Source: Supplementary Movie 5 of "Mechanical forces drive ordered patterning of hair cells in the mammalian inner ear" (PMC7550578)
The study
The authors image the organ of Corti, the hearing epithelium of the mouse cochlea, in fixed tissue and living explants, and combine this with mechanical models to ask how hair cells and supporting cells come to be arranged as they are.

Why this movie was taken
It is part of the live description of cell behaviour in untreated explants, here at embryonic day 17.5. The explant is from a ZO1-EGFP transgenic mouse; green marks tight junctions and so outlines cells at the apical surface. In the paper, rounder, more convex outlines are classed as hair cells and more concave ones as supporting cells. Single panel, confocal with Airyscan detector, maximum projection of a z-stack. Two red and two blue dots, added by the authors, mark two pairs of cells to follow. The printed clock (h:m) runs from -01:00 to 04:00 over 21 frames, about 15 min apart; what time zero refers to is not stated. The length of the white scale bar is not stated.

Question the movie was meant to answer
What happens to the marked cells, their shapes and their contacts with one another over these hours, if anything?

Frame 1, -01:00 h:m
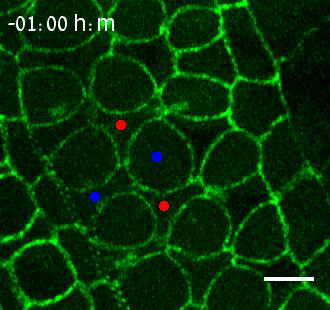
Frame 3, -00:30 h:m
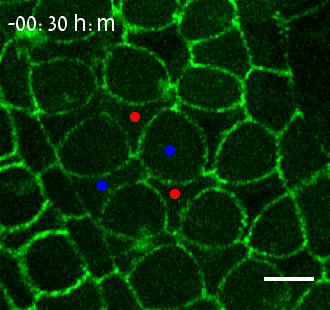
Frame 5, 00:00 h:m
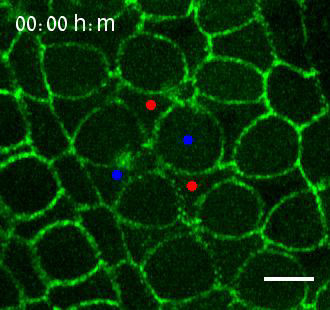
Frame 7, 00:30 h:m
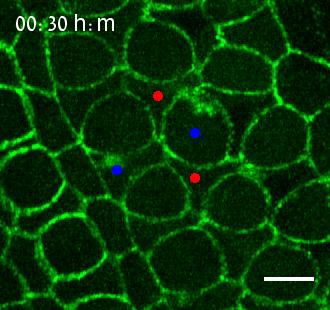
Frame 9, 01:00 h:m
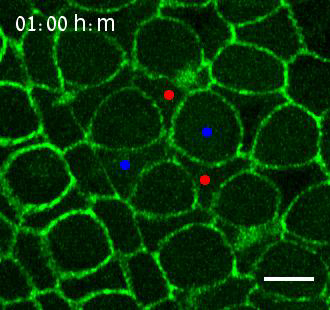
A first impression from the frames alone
The sheet's apical surface seems to expand, which masks the convergence of the red-marked cells. Seen, by rough measurement: the spacing of the blue dots grows by about a quarter to a third, while the red dots barely change spacing. The marked hair cell and a thick-outlined hair cell both look wider at the end, and the distance between them grows by roughly a sixth while the scale bar stays fixed. The outer side travels farther laterally than the thick-outlined row. Inference: the exchange is superimposed on a general expansion or flattening. With that removed, the red pair would converge and the blue pair diverge, as in an ordinary T1; without it, the exchange looks like one-sided separation. Expansion would also explain part of the widening gaps, which the notes treated as local.

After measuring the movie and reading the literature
Some older hair-cell sheets widen across their rows
In two of three films measured from day-17.5 mouse hearing-organ explants, the imaged sheet became about a fifth wider across its cell rows but hardly longer along them, which explains much of one marked pair's separation; whether the tissue truly widens or merely tilts is untested.

What could not be tested comes first: without the z-stacks, true widening cannot be separated from a change in tilt, and supporting-cell areas and junction lengths were not measured.

The reader suspected that the whole sheet expands and hides the approach of the red cells. There is expansion, but it has a direction. Blue spacing rises 30-34%; red barely changes until the last frame. Following the hair-cell centres, the field grows x1.21 across the rows and x1.075 along them. Whole-image registration, which recovered a synthetic stretch, gives x1.21 and x1.05. Cells are uneven: 7 of 11 have a clear area increase, the marked hair cell does not until the last frames, and one shrinks.

Of three E17.5 movies measured, two widen. Movie 2 gives x1.20 across and x1.005 along, from 44 cells over 9.75 h. Movie 6 gives slight contraction, from only three cells over 2 h. Neither of two E15.5 movies widened across rows; they sheared and lengthened along them, by registration alone.

Tilt is a serious rival. The authors say the tissue is usually tilted and was maximum-projected, and projection shrinks apparent area. Simple untilting should stretch each cell as much as the row spacing and leave its along-row width alone. In Movie 2 cells grew 10% across and 6% along while spacing grew 19%. In the main movie only 5 of 11 cells grew more across than along. I infer real widening plus cell growth with an unknown untilting share, at about even odds.

For the neighbour exchange, orientation matters. The blue pair lies across the rows, so widening explains roughly half to 70% of its separation and leaves a modest divergence. The red pair lies along the rows, so little of its movement is masked. Corrected red spacing dips by about 10% in mid-movie but is 92.8 px at the end, against 91.5 px at the start. One four-cell fit keeps it at 84.3 px; fits from later starting frames do not. The claim that correction restores a converging red pair is therefore weak. The exchange does not depend on it: by eye, close-ups show the red cells coming into contact, as in the authors' segmentation (Fig. S3c).

The paper reports the T1 and hair-cell growth with age (Fig. S2), and plots displacement only for E15.5 (Fig. 2c, S3a). I found no measure of this strain. It is mainly a caution for distances read from these projections, and possibly a real widening in some explants.

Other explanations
1. Untilting or flattening in a maximum projection (about 35% as main cause). For: Methods say the apical side is usually tilted and was maximum-projected; one-axis strain with near-zero along-row strain is its expected signature; about 34 degrees of initial tilt would suffice and fits 15-30 slices at 1 um (calculation); the outer edge cell J expands most (x1.45). Against: hair-cell extents (above); area ratios vary 0.90-1.45; J also grows x1.20 along the row. Not excluded: cell rounding or a curved surface could hide a tilt.
2. Spreading of the explant on Matrigel: one possible cause of the real widening in the main explanation, not separable from it here. For: explants are attached to Matrigel; in Movie 2 the strip from Hensen border (-23.5 px) to inner hair cells (+23 px) spreads, although single strips vary (-8 to -31, +4 to +34 px). Against: 0 of 2 E15.5 movies widened across rows.
3. Hair-cell apical growth alone (about 12%). For: Fig. S2a, hair-cell area larger at P0 than E17.5. Against: spacing along rows hardly grows; across rows spacing grows more than cell width.
4. Zoom, display or tracking artefact (about 3%). Against: fixed scale bar, two methods, synthetic control, no along-row change in Movie 2.

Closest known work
Nearest opened: PMC7550578 (source): same movie and T1, hair-cell growth with age, E15.5 displacements and shear. Left as new: the field strain of the E17.5 movies and its alignment with the blue pair.
PMC8254216 LocalZProjector/DeProj (opened): projection of tilted epithelia reduces apparent area by 1-cos(angle); same measurement hazard, other tissues, not cochlear time-lapse.
PMC13739671 (passages opened): developing cochlear hair-cell apical surfaces, including doming; no live strain in those passages.
PMC5593176 and PMC9773838: search-result openings only, not opened.

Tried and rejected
Unseeded watershed over-segmented and was replaced by outline fitting. Direct frame 1-21 fit: 4 cells, unreliable. Supporting-cell and gap areas, and junction lengths, not measured. Not run: cell tracking of the E15.5 movies; surface reconstruction (no z-data). Movie 6 gave contraction from 3 cells. Searches found no direct precedent, which is not proof of absence.

